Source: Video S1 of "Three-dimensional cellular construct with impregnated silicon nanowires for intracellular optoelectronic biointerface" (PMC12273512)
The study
The authors build a 3D scaffold containing free-standing silicon nanowires that cells can take up. They use light on single nanowires to stimulate chosen cells, and compare cells in flat 2D culture with cells in 3D.

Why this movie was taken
It is the 2D case with normal human dermal fibroblasts (NHDFs) grown on a collagen-coated glass dish. Nanowires were seeded on the cells and the rest rinsed off. Cells are loaded with the calcium dye Fluo-4 and filmed on a spinning disc confocal microscope. One nanowire is hit with a focused 640 nm laser pulse (10 ms, 10 mW, spot about 0.3 µm). Left: Fluo-4 (green, brighter when calcium rises). Right: the same field as dF/F, the relative change in Fluo-4 signal per pixel, in false colour (blue appears low, yellow to red high). Frame interval, pulse time and scale are not given for the file.

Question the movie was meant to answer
Does calcium change after light is aimed at one nanowire, and if so where, when and in which cells?

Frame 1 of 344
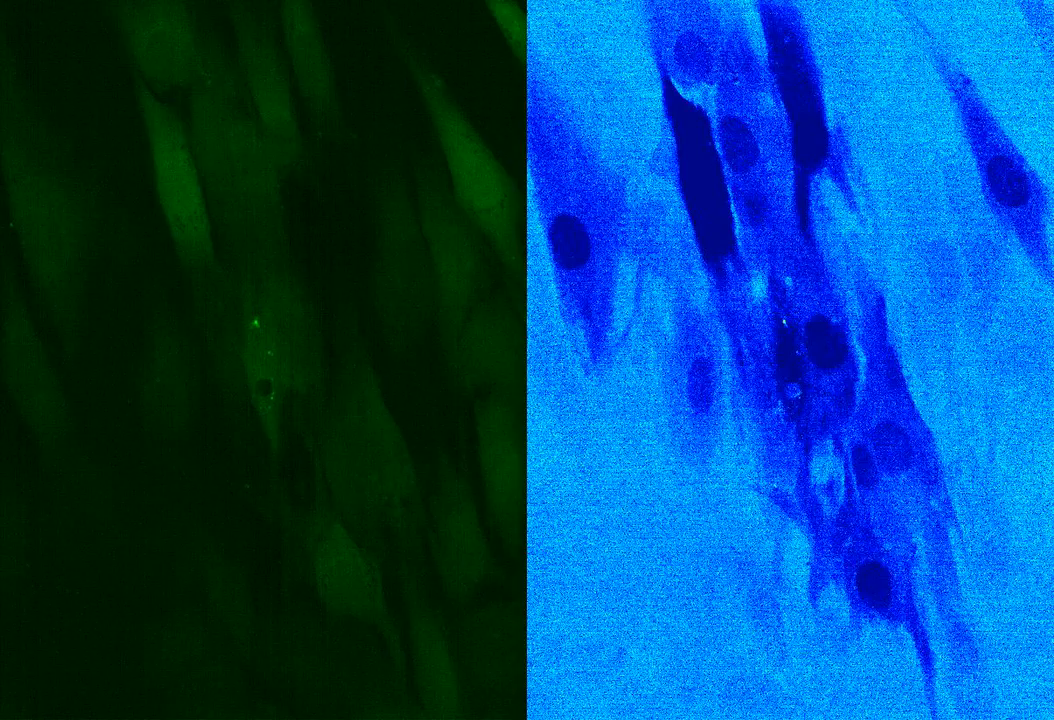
These dermal fibroblasts are at or near calcium rest: Fluo-4 is dim throughout the long, roughly parallel cells, and no cell or wavefront stands out as active. Some cells are modestly brighter, but dye loading and cell thickness could explain that as well as calcium.

Resting fibroblasts are known to keep cytosolic calcium near 100 nM by pumping it into the endoplasmic reticulum and out across the plasma membrane. A stimulus can release it through IP3 receptors or admit it through membrane channels. Neighbours can pass the signal on through gap junctions or released ATP. The experiment asks whether a light pulse on one silicon nanowire, by photoelectrochemical or local heating effects, can start such a rise, and whether it stays in one cell.

Beside the central cell's nucleus, a brighter, tapering strip, either part of that cell or a thin cell lying over it, carries a few bright specks and a small round dye-excluding body, perhaps a vacuole. The specks may be nanowire-associated or dye trapped in organelles; the target is not marked.

In the dF/F map, a central group of cells and many oval nuclei already read lowest. A map referenced to this frame would be nearly flat, so the baseline probably includes later, brighter frames. The pattern may therefore foreshadow which cells respond, but it does not show that calcium is falling now.

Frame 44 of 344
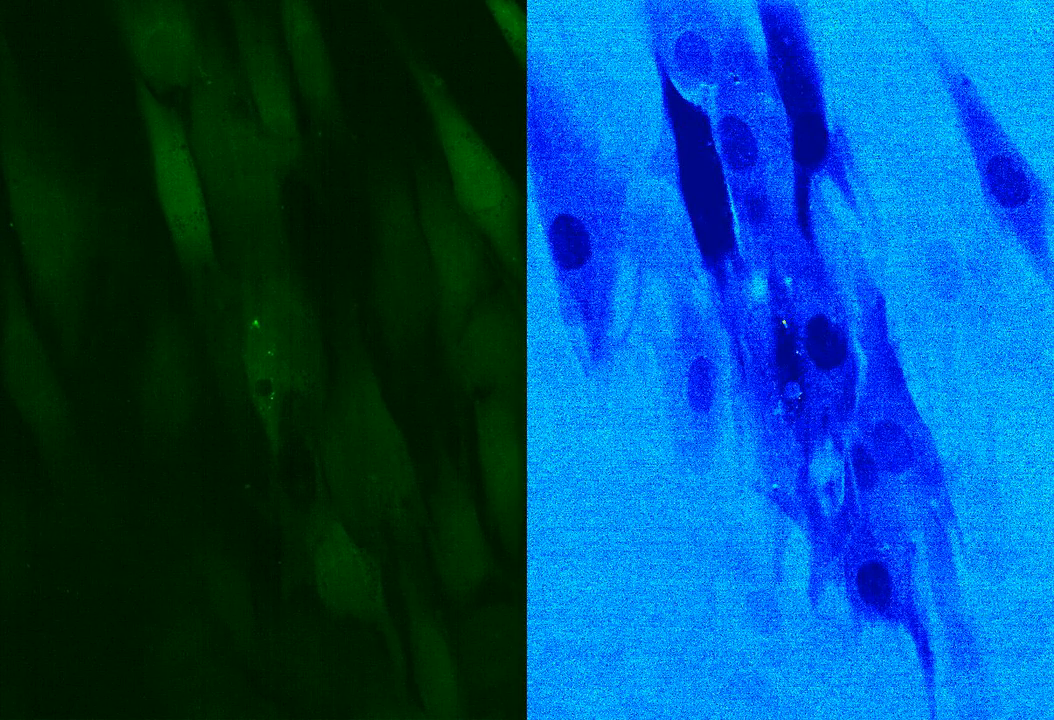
The fibroblasts stay at or near calcium rest through this interval. No cell flashes, and no wavefront leaves the speckled central cell. Fluo-4 does creep up by about 3 to 10%, mostly early on, but it does so in nearly every cell at once, including cells far apart, with no order or front. Calcium signalling would pick out individual cells, so a slight focus or illumination change is the better reading. The elongated cell near the top of the central group, whose nucleus becomes easier to pick out in dF/F, shares in this small shift rather than responding alone.

This steadiness suggests that pumping and leak are balanced and that these cells are not oscillating spontaneously over this period, which will make any later sharp rise easier to attribute to the stimulus. The bright specks stay in place within or on the central cell, so they are probably held there rather than drifting freely, though that does not identify them as nanowires. Either the pulse has not yet come or it has produced no visible response; the frames cannot say which.

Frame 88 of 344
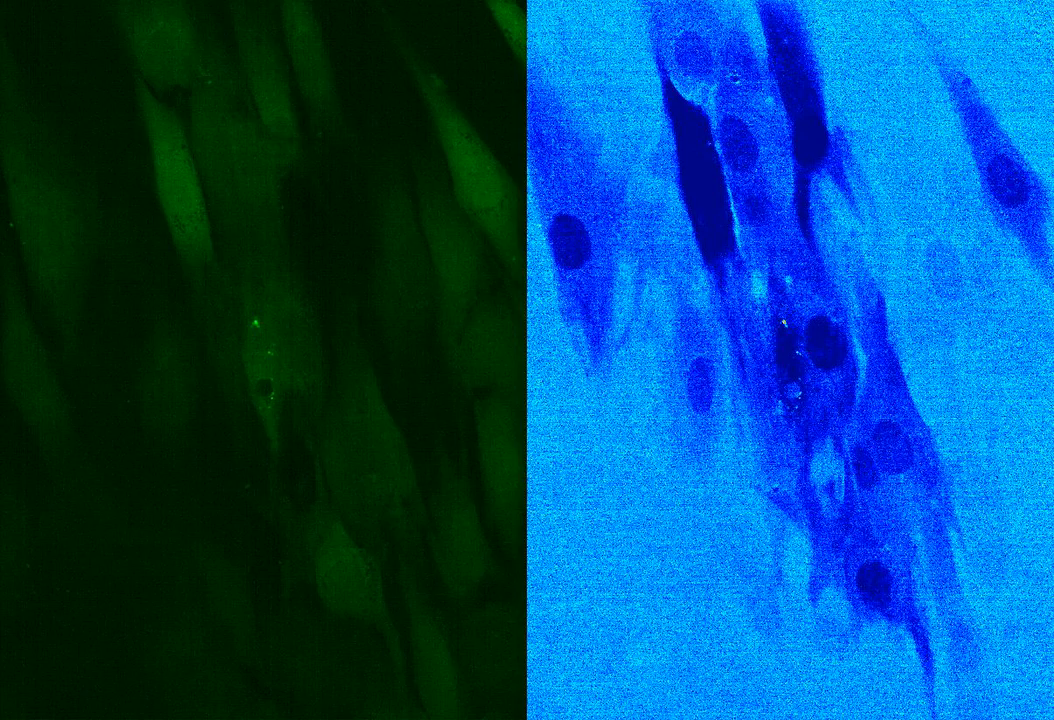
The fibroblasts are still at or near calcium rest: no cell brightens in Fluo-4, and the dF/F map keeps the same low-reading cells and nuclei, with no wave leaving the speckled central cell. By the end of the interval, a few nuclear outlines and the cytoplasm beside the left-hand neighbour's nucleus look slightly different. Because these faint changes appear in several separate cells without spreading, a small focus shift explains them better than calcium signalling.

The continued quiet argues against frequent spontaneous calcium spikes over this stretch, though rare ones remain possible. If the map's baseline does include a later rise, the especially low nuclei would suggest that the rise will reach them too. In other cells, calcium enters the nucleus readily through its pores, and Fluo-4 often reports a strong nuclear signal, partly because the nucleus lacks the organelles that crowd the cytoplasm. There is still no sign of when the pulse is delivered.

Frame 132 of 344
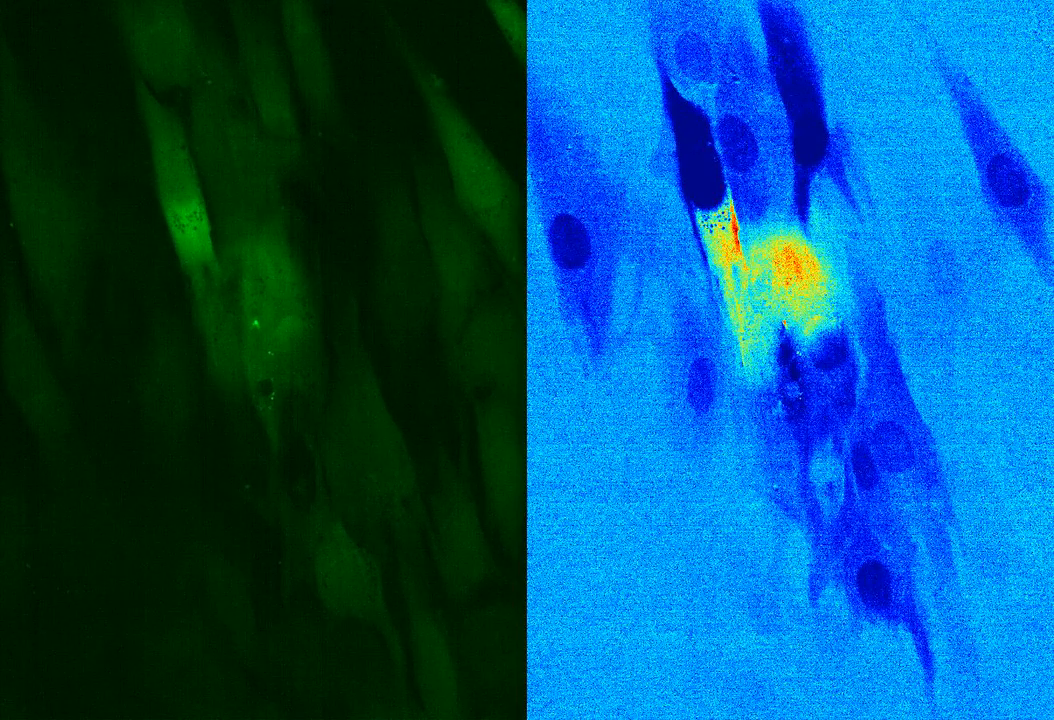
Calcium has begun to rise at one point, and the wave is now invading two adjacent or overlapping fibroblasts. After quiet through frame 115, Fluo-4 jumps at frame 116, between one image and the next, in a nearly round patch that already spans their apparent boundary. The patch then splits as its middle dims and two lobes brighten: one extends both ways along the slender upper-left cell, while the other grows more slowly through the central cell and now touches its nucleus. Most neighbours stay at rest.

The sudden, single origin fits the laser pulse, though its timing remains unmarked. A nanowire at the cell contact could have stimulated both cells at once; very rapid transmission is an alternative. The steep front in the slender cell, still advancing while the origin stays high, suggests regenerative release from the endoplasmic reticulum, probably through IP3 receptors. Membrane leak could contribute. Small dark spots behind that front are probably dye-excluding organelles.

The origin lies beside the bright specks, weakening the earlier idea that they mark the target. The rise in previously low-reading cytoplasm supports a baseline that includes later activity.

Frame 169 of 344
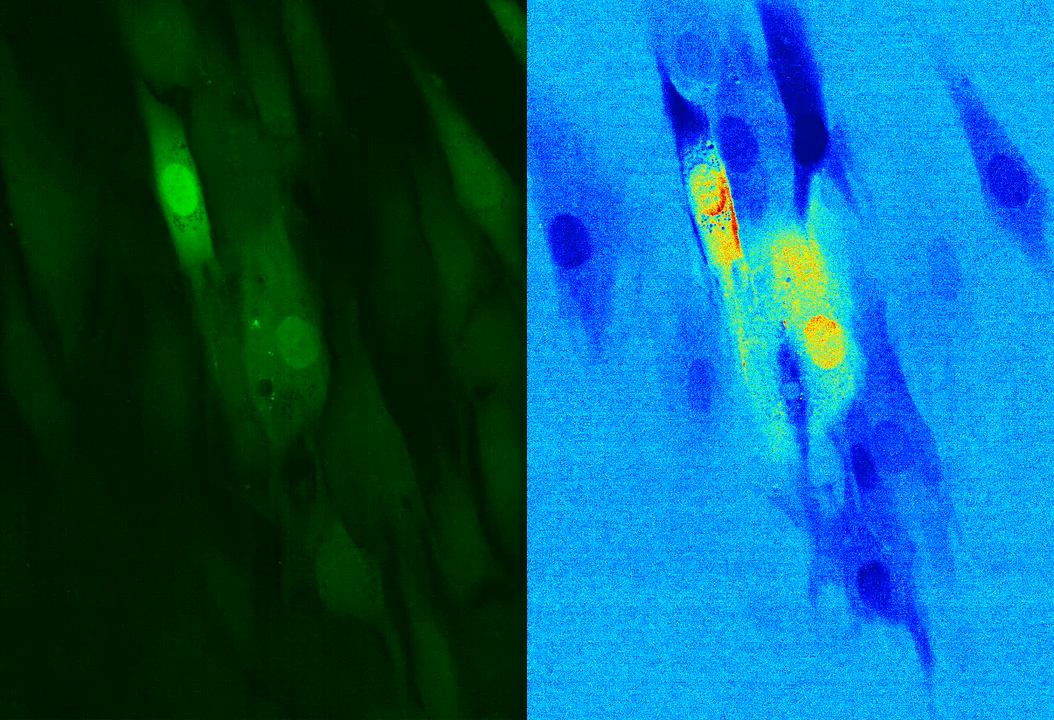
The calcium wave now sweeps through most of both responding fibroblasts and enters their nuclei. In the central cell, Fluo-4 lights the nuclear edge facing the origin first, then fills the nucleus across to the far side as the front passes into the cell's lower end. The slender cell's nucleus fills later, also from the near side. This directional filling fits calcium entering through nuclear pores as the cytoplasmic wave arrives. Both nuclei end up brighter than most surrounding cytoplasm, but Fluo-4 often reads high in nuclei, so that need not mean more calcium there. The tapering speckled strip beside the central nucleus still reads low in dF/F, so it may be a separate, unrecruited cell lying on top.

The central front now travels farther than the slender cell's, reversing their earlier order. The slender front slows around and beyond the nucleus, perhaps because less endoplasmic reticulum there can relay release; its far tip stays low, though rising slightly. The central cell's origin is fading a little, so pumping may be starting to outpace release. A small round dye-excluding body appears beside the origin by about frame 148, perhaps a new vacuole or an organelle coming into focus.

Spread beyond the pair is just starting. The thin tail of the cell above the central cell brightens at its tip, where it meets the origin, and two left-hand neighbours brighten by about a fifth while the gaps between cells barely change. Any coupling looks slow rather than absent.

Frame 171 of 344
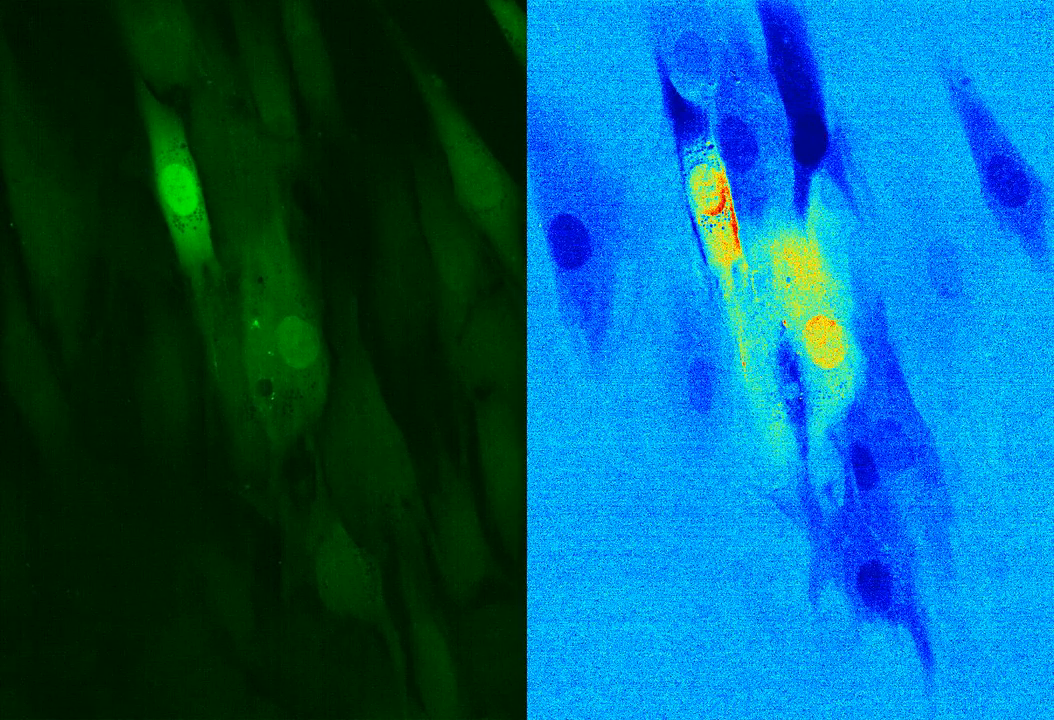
Both responding fibroblasts hold their raised calcium with almost no change over these two frames, which contain only one new image. Neither front makes a clear advance, the slender cell's far tip stays low beyond its nucleus, and no further cell joins. Fluo-4 in the central cell's nucleus looks slightly more even, as expected if calcium and dye are equilibrating inside it, but the change is barely above the noise. The interval is too short to tell a stalled wave from a slow one, or to measure recovery. Release and removal are probably close to balanced for the moment.

One caution concerns the earlier account of directional filling. In the slender cell, the high dF/F crescent on its nucleus persists and lines up with a high strip along the same side of the cell, while the opposite edge reads low. Fluo-4 itself looks fairly even across that nucleus. A small sideways shift or shape change relative to the baseline could therefore produce part of this apparent gradient.

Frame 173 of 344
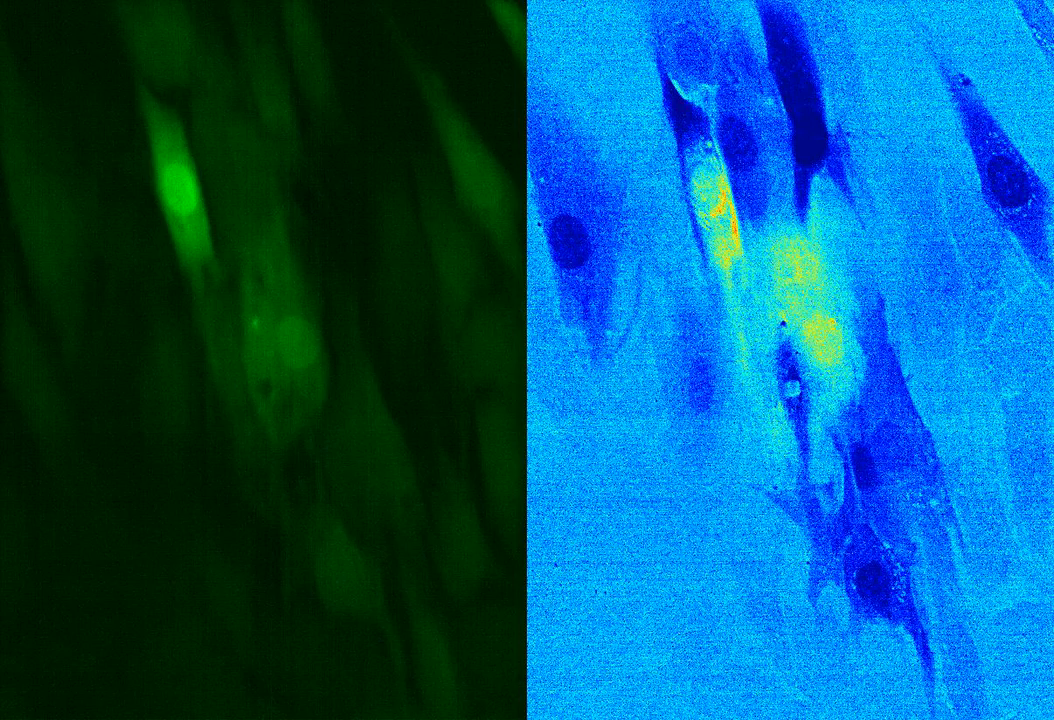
Both responding fibroblasts still hold raised calcium, and their apparent dimming is probably not recovery. Fluo-4 loses sharpness throughout the field at once: the small dye-excluding organelles beside the slender cell's nucleus disappear, the specks in the central cell soften, and the dF/F map gains new edges and perinuclear grain even in resting cells. Calcium pumping would not blur organelles or alter quiet neighbours in step, so an abrupt focus change is the better explanation. With nuclei blurred and thin margins and streaks more evident, the optical section has perhaps moved toward the flat base of the cells.

The lower dF/F in both nuclei and around the origin therefore cannot be used to measure calcium removal, though some real decline may be hidden within it. The slender cell's far tip remains low. No new cell lights up, although the blur would hide small changes in the faint neighbours and in the tail of the cell above.

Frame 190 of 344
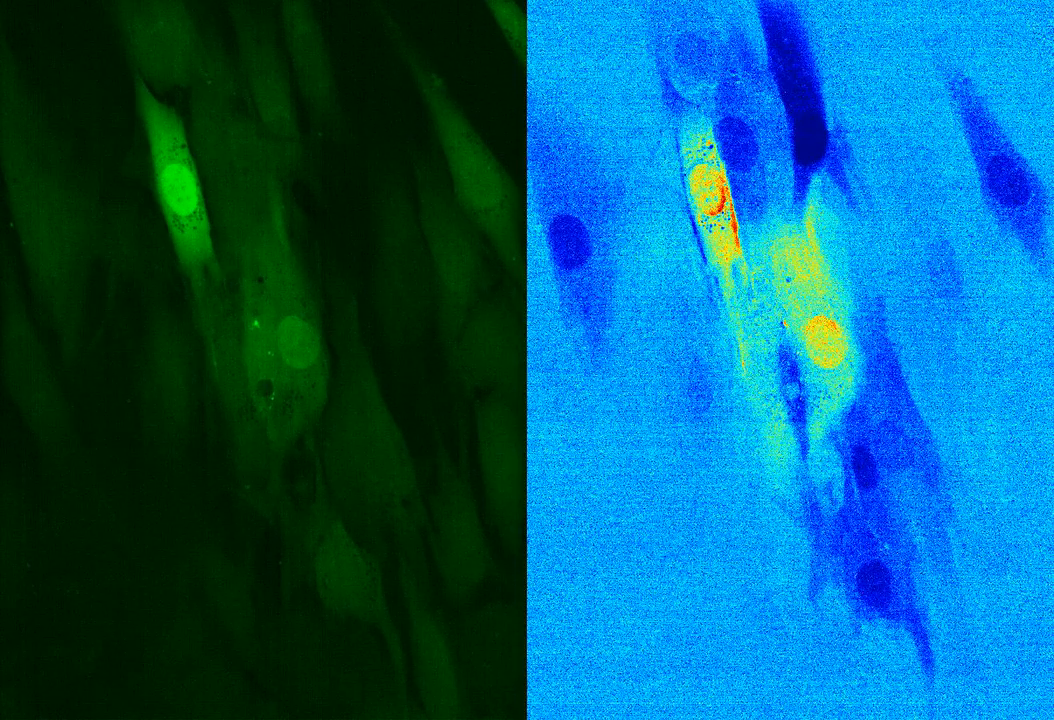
Both responding fibroblasts still hold raised calcium, and the earlier dimming was mostly a focus loss: within a few frames their nuclei brighten again in Fluo-4, as the slender cell's dye-excluding organelles sharpen and the false perinuclear grain leaves resting cells. Pumping could not reverse in this way.

After focus returns, the central cell's origin fades slightly while its nucleus stays high. Clearance may be starting in the cytoplasm, with the nucleus lagging because its calcium must leave through pores to reach the pumps, though a small residual focus drift could contribute. In the slender cell the front keeps advancing past the nucleus and the far tip brightens by about 40%. The front is broader than it was below the nucleus, so slower or weaker store release, helped by diffusion, may be carrying it. The crescent on the slender nucleus persists, favouring displacement or shape change over a calcium gradient, which diffusion should even out.

The response is no longer confined to this pair. In the cell above the central cell, the thin tail turns bright from its tip upward, to about twice its resting Fluo-4, while the nucleus and body stay low. To the left, the nearer side of one neighbour and the nucleus of another are now 30 to 50% above rest, with the dark gaps between cells up by far less, so scattered light is a poor explanation. Calcium or IP3 is probably crossing contacts, or released ATP is reaching these cells.

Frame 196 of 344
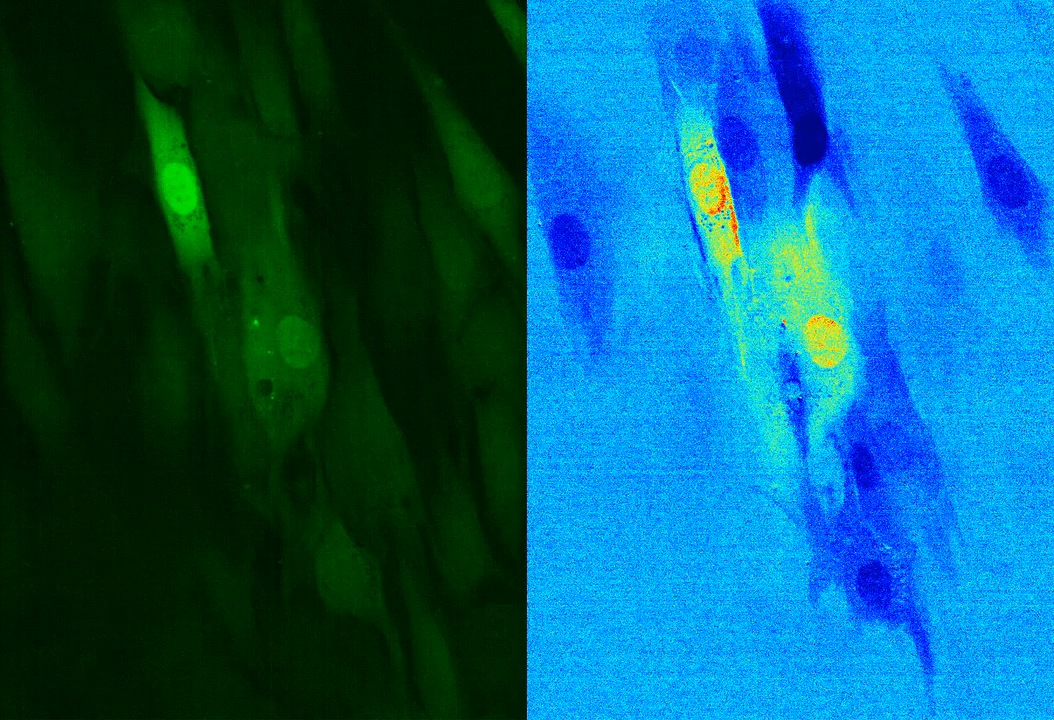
Both original fibroblasts keep their calcium raised, with little net change except at the slender cell's far tip, which goes on brightening. Fluo-4 dims through both nuclei, then returns almost to its earlier level, while edges and perinuclear grain come and go in resting neighbours too, so this is a second focus excursion, not a calcium oscillation. The central cell's origin comes back to nearly its earlier level, so no clear clearance can be read from these few frames.

The plateau suggests that calcium supply still nearly matches removal. In other cells, emptying the endoplasmic reticulum opens store-operated Orai channels, which can sustain such a plateau; continued leak at the stimulated site or slow pumping could do the same here.

The slender cell's crescent persists even as the rest of its nucleus dims, and still continues into the strip beyond the nucleus, again favouring displacement over a nuclear calcium gradient. The recruited neighbours also hold their signal through the excursion: the tail of the cell above stays bright, and the nearer left-hand cell's nucleus continues to gain a little. Their rise therefore outlasts the change in focus, as a real calcium response should.

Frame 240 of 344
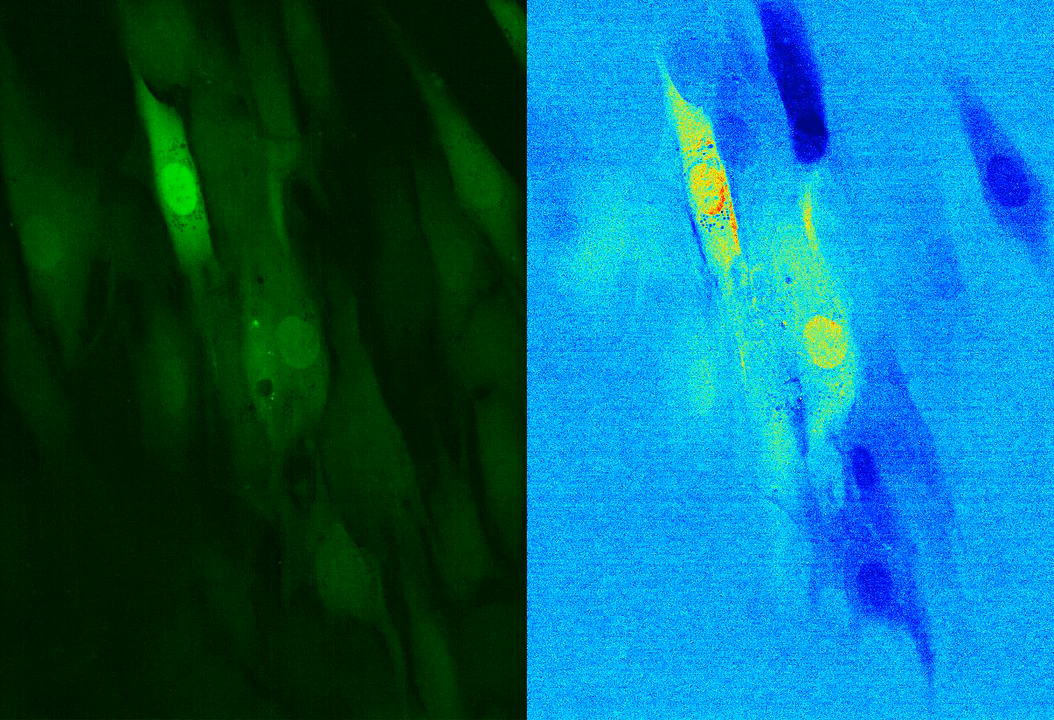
The calcium response is spreading through the neighbours in a directed way. To the left, Fluo-4 in the side facing the slender cell is already near its plateau, and a slow front now crosses outward to the outer cell's nucleus, which gradually fills and becomes visible. The nearer left-hand cell, beside the slender cell's lower end, responds earlier: its nucleus reaches half of its rise near frame 198, the outer nucleus only near frame 236. The nucleus just right of the slender cell also climbs. These ordered changes, unlike the focus excursions, build steadily and do not reverse.

In the cell above the central cell, the bright signal climbs the whole tail and reaches the near edge of the nucleus, while the cell body beyond stays low. The tapering speckled strip beside the central nucleus also brightens, losing its low dF/F from the end facing the origin first, while the central cell around it does not rise; this supports a separate thin cell lying on top.

The delayed, slow rises differ from the original steep front. Probably IP3 or calcium passes through gap junctions, or released ATP activates neighbouring purinergic receptors; the frames cannot separate these. The neighbours' low starting values support a baseline that includes later activity.

In the slender cell, calcium now fills the far tip. The central cell fades around its origin and more modestly in its nucleus, so pumping there is probably overtaking supply.

